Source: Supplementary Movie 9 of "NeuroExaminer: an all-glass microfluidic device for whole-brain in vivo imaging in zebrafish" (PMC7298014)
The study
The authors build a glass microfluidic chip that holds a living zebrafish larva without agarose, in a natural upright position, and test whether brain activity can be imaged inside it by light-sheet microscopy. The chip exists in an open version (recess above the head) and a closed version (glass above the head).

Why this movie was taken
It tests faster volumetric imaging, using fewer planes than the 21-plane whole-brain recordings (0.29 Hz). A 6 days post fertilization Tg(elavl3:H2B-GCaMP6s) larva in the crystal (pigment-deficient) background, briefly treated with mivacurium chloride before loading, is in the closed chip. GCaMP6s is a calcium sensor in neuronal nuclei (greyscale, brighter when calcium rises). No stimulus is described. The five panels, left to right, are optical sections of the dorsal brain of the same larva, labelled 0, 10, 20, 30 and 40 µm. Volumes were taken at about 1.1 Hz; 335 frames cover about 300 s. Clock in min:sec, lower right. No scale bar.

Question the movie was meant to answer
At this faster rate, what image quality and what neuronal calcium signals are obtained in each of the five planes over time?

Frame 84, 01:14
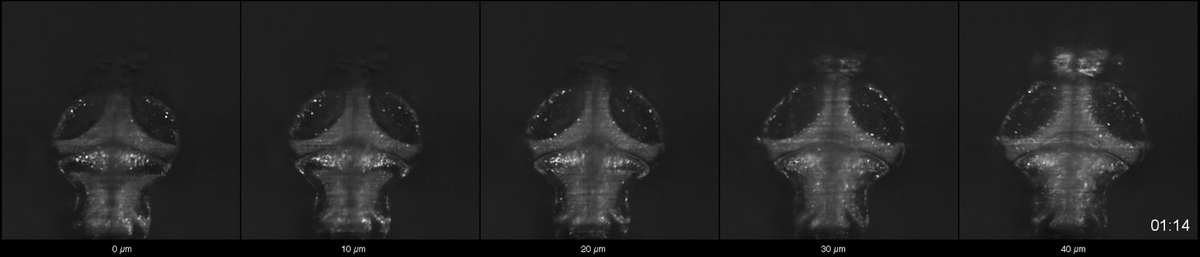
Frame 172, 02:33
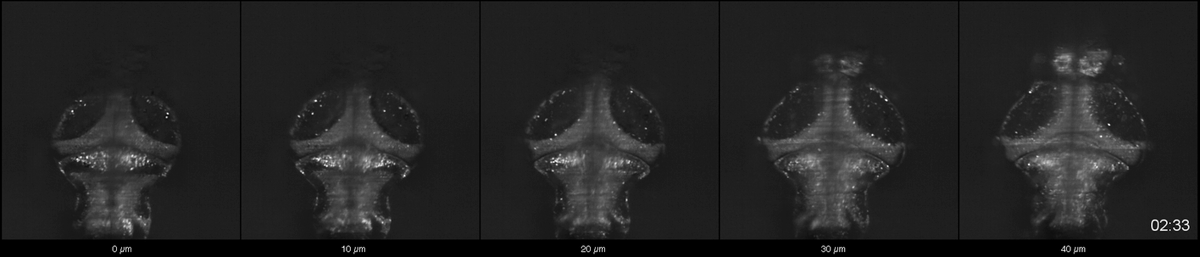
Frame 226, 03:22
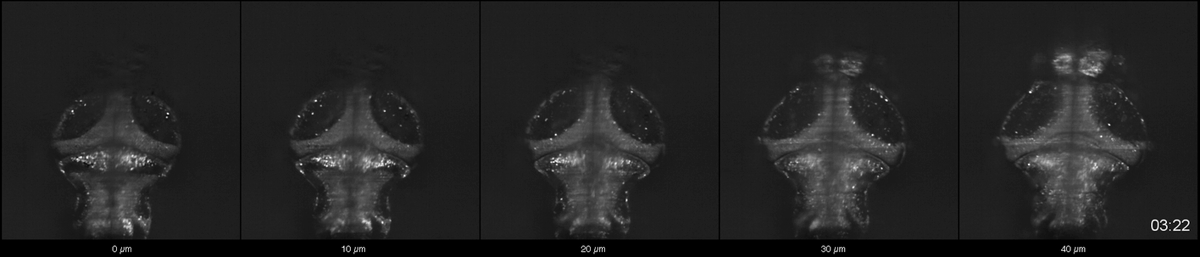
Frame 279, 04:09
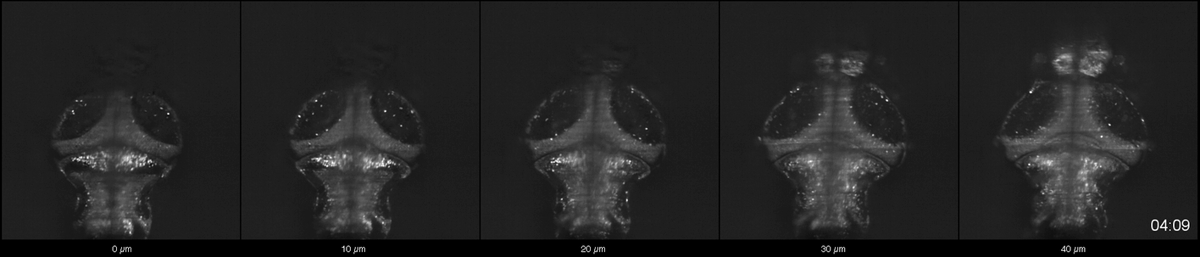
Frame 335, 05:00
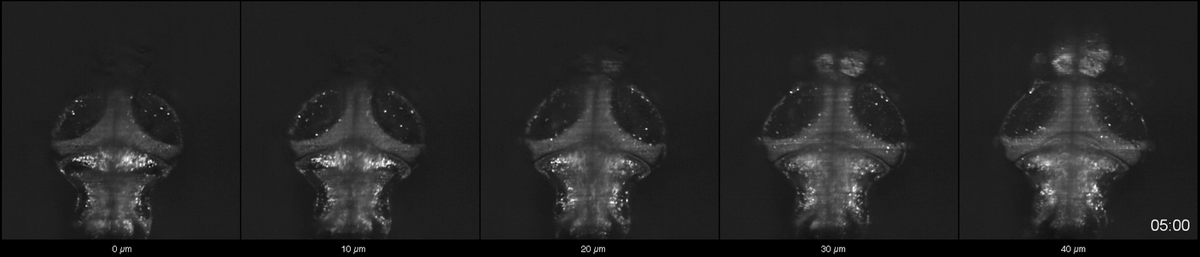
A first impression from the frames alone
Lateral hindbrain neurons step up with successive bursts, then climb steeply and stay high, as an integrator might. The clusters are dim early, modestly brighter from about 02:50, step up during the burst near 04:01 without falling back, climb from about 04:16, pass through the last large burst without pausing and level off near the end. Both sides do this together while the tectum stays steady. A ratchet that does not decay between bursts, beside medial nuclei that decay within seconds, suggests persistent firing or accumulating drive. Guess: these could be lateral medulla cells tracking unsuccessful motor commands in a paralysed larva (futility-related lateral medulla activity is known from other work), arousal, or sensory or chemosensory input building up in the closed chip. Depth drift may contribute, although the notes argue that it cannot explain the rise at 0 to 30 µm.

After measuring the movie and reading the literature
Side hindbrain neurons slowly brighten inside closed chip
In both fish filmed in the closed glass chip, but not in the one filmed in the open version, matching groups of neurons on the two sides of the hindbrain became brighter over minutes; the cause is untested, and in one of the fish most of the rise came after the large bursts of nearby activity had stopped.

What cannot be answered comes first: nothing here measures oxygen, CO2, heartbeat or motor output, only one open-chip fish was available, and the cells were not registered to an atlas. Cause and identity are inference.

The first reader saw something real. Late in Movie 9 two mirror-image groups of nuclei, about 60-80 µm from the midline and 100 µm behind the cerebellum, brighten in every plane. Of 55 nuclei chosen for late brightness, 50 end above dF/F 0.5, and left and right change together, while midbrain declines and medial nuclei keep bursting and recovering.

The brain moves about 6 µm in depth, faster during the climb. An early-plane mixture at the measured depth predicts the midline but underestimates the lateral groups 1.34-2.25-fold at 0-30 µm. Drift is not the main cause.

The ratchet is there, with a twist. After the first burst 0 of 47 responding lateral nuclei hold half their gain; after the fifth 34 of 53 do, after the sixth 49 of 52; medial nuclei never exceed 2 of 40. A fixed integrator cannot do this: a 5 s leak fits the first half and a perfect sum the second. A slow rise underneath the bursts could.

Movie 6, also closed, shows the same positions rising on both sides, well above the brightest early value in neighbouring planes; Movie 4, open, does not, in any plane from 20 to 110 µm. In Movie 6 the large medial bursts end at 243 s, yet the lateral rise accelerates until 598 s. Against a clean separation, the rise starts before 243 s at some depths and a few tiny medial events remain. So large local bursts are not needed to sustain the climb; whether they start it is open.

Two of two closed and none of one open is too few to blame the chip. I favour a drive that builds over minutes in an apparently unperfused chip (absence of flow is inferred). A failing larva is a serious rival: Movie 6 activity spreads to medial hindbrain and midbrain, cardiac arrest gives hindbrain-first calcium, and the authors excluded larvae with irregular high calcium. Movie 9's larva was still bursting. Persistent lateral medulla activity after futile struggles is the nearest known result, but lasts tens of seconds.

The paper plots only windows before the steep climbs and does not mention this. Decisive tests: flow on or off, graded oxygen and CO2 in both chips, heartbeat and motor nerve recording, a calcium-insensitive label, and the authors' remaining fish.

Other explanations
1. Burst-driven integrator (first reader), 0.15 as the full account. For: gains concentrate in bursts in Movie 9; retention grows to 49/52 nuclei; a non-leaky sum fits the second half (R2 0.88). Against: a 5 s leak fits the first half (R2 0.93) and neither fits both; a sum fits any rising curve; in Movie 6 the rate accelerates with only minute medial events. Bursts outside the imaged medial nuclei, or shorter than the 3.4 s sampling, are not excluded.
2. Failing or unhealthy larva, ischaemic calcium load, 0.2, overlapping the best reading. For: the reporting summary says unhealthy larvae, e.g. with irregular high calcium, were excluded, so such fish occurred; spread from lateral to medial to midbrain in Movie 6; hindbrain-first calcium after cardiac arrest (PMC5583756). Against: these two fish were kept; Movie 9 still bursts; the clusters are selective; the published wave came ~1,800 s after arrest.
3. Futility/passivity cells of the lateral medulla (L-MO), 0.15 as trigger; as identity it is compatible with the best reading. For: bilateral, persistent, swim-suppressing (PMC12265949); bursts stop around the rise in Movie 6. Against: tens of seconds in print; bursts continue in Movie 9; the open fish is quiet ~100-460 s without a ramp; no atlas registration.
4. Depth drift or optics, under 0.05: checks.
5. Light or heat, 0.1. Both chips were lit, but dose per cell is not known to match, and Movie 9 (5 planes, ramp by 300 s) exposes these planes more often than Movie 6 (ramp later).

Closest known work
Nearest: PMC12265949 (passages opened). Futile struggles give sustained activity in swim-suppressing lateral medulla through noradrenaline, astroglia and adenosine. Same: bilateral lateral medulla, outlasting motor events. Differs: shown over 0-60 s after a struggle in virtual reality. Left as new: a rise over minutes without a task, the change from forgetting to holding within one recording, and the closed/open contrast.
PMC12889612 (passages opened): L-MO oscillates and is anticorrelated with swim vigour; names dorsocaudal SLO-MO integrator cells. No such ramp in the passages read.
PMC5583756 (passages opened): calcium wave after cardiac arrest, hindbrain then midbrain then telencephalon, ~1,800 s later. Same: hindbrain first. Differs: lethal model, wave; no bilateral clusters in the passages read.
PMC8260785 (abstract only): hindbrain ramps of seconds before saccades.
Searches on hypoxia, CO2 and slow ramps found no match; they cover titles and abstracts of open papers only.

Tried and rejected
Drift: rejected for Movie 9 at 0-30 µm and for Movie 6 at 50-100 µm on both sides. Single leaky integrator: no one time constant fits both halves. Derivative lag: lateral follows medial by 2-4 frames in both halves, so timing did not change. Quietness alone as trigger: open fish quiet ~100-460 s without a ramp. Levelling off: still 1.55 %/s at 290-300 s. My earlier wording that Movie 6 had no bursts at all was too strong: 3-4 tiny medial events remain. A check failed with a code error and was rerun as; a check returned nothing because the search quota was spent.

